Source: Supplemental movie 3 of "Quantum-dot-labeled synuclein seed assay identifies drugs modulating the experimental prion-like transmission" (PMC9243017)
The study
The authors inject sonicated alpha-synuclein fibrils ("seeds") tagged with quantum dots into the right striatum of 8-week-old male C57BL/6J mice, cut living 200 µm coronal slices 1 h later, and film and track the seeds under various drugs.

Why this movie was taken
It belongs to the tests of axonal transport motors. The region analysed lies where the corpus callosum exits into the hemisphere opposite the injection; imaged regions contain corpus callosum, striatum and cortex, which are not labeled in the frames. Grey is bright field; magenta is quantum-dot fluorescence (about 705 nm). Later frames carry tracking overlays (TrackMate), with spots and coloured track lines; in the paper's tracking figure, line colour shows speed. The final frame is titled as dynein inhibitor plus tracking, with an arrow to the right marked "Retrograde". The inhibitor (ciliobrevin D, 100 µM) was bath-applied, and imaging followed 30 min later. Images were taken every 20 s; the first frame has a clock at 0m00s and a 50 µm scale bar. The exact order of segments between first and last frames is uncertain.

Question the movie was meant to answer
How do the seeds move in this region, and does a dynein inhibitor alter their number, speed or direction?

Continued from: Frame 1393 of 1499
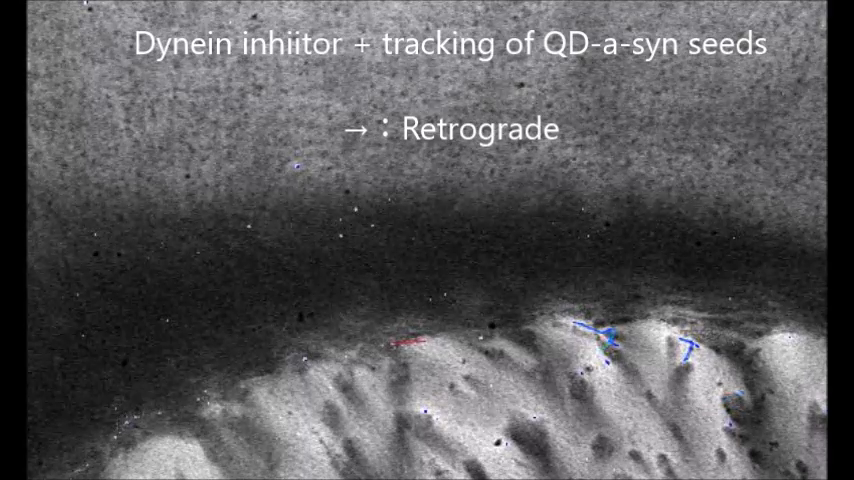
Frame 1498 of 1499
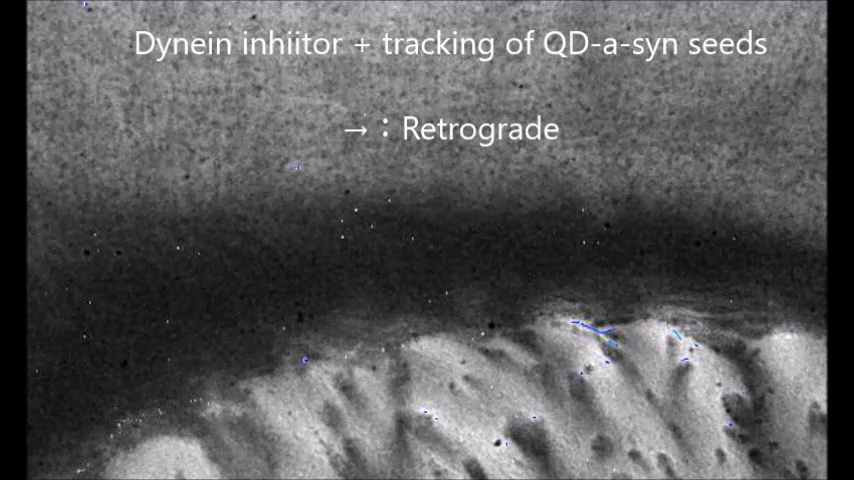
With dynein inhibited, the callosum ends the recording still holding seeds but showing almost no tracked transport. The seeds near the cortical border and the pair in the lower callosum stay parked, and the upstream striatal-edge row persists, as expected of stalled cargo or seeds never bound to dynein. The single fast-class border track disappears with no successor, so it gives little support for residual motor runs.

One seed, probably the slow traveller replayed, again shifts well along the tract against the retrograde direction without gaining a path, so untracked does not mean immobile. Striatal lines keep joining fixed sites, and one briefly spans a dark bundle, strengthening the case for false links.

Overall, the straight retrograde runs prominent at baseline are nearly absent, which suits dynein-driven transport. A true loss of seeds is less secure: many remain, tracking misses some, and slice ageing, focus and supply are uncontrolled here. A vehicle-treated slice over the same time would help separate these.

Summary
The callosum carries axons between hemispheres, offering seeds parallel microtubule lanes for dynein and kinesin. At baseline (clock 0 to about 30 min), seeds streamed along the callosum, mainly retrograde, at about 1-5 µm/s, while other callosal seeds, the large clusters and most grey-matter seeds stayed put. A border seed parked for 18 minutes then ran about 240 µm in 100 s, and a large seed ran about 410 µm in 100 s (26m40s to 28m20s) and stopped. The tracked segment replays the same recording.

After the title card, with dynein inhibited, the same field, slightly shifted, held dimmer seeds. Nearly all callosal seeds stayed parked for 29m40s; no fast retrograde run was seen, and one seed crept the other way. A row of small seeds on the upstream striatal edge was present from the start and persisted. The drug tracking replays this recording and shows almost no callosal paths.

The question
Direction is answered best. At baseline, steps along the tract were about seven to one retrograde (110 against 15, the 15 no more than chance linking gives); under drug none of the 110-type steps remained. Baseline seeds dimmed to a third of their brightness would still have shown 69, so the loss of runs is not a detection effect. This is consistent with dynein-driven transport.

Speed: baseline runs have a median near 3 µm/s, faster than the 1.0 µm/s net and 1.5 µm/s active speed of quantum-dot BDNF in cultured axons [PMC9008462], so flow between fibres is not excluded. Under drug there are no fast runs to compare.

Number is least secure. Visible seeds are fewer early under drug (211 against 961), as the authors state, but fixed seeds that can be matched are also mostly two to five times dimmer, faint seeds in the tract vary without travelling, and striatal spots had already halved during baseline. The tracking misses real seeds, and most striatal tracks follow tissue contrast.

No vehicle slice is shown. In the companion dynasore movie some tract-directed movement survived a similar delay, which suggests that ageing alone need not stop everything, but that is not a matched control. Ciliobrevin D can also impair anterograde transport [PMC4491617].

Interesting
1. Seeds switch between rest and fast travel at baseline: one left after 18 minutes parked, another stopped after a long run. They may be motor cargo that pauses, or loose seeds caught between fibres. Sure of the switching, unsure of the carrier. Test: second-scale imaging in labelled axons, with inert quantum dots injected alongside.

2. One callosal seed moves against the retrograde direction under drug, about 250 µm in 29m40s, averaging 0.14 µm/s with a rest midway. It may be pausing kinesin cargo, or extracellular drift. Sure of the movement, unsure of the mechanism. Test: a kinesin inhibitor, and faster imaging.

3. Small seeds line the upstream callosal-striatal edge under drug, about ten throughout. They could be stalled cargo, or seeds trapped along a vessel or tissue boundary; the steady count gives no sign of continuing arrival. Sure of the row, unsure of its cause. Test: stain axons, vessels and glia afterwards, then wash out the drug and see whether the row clears.

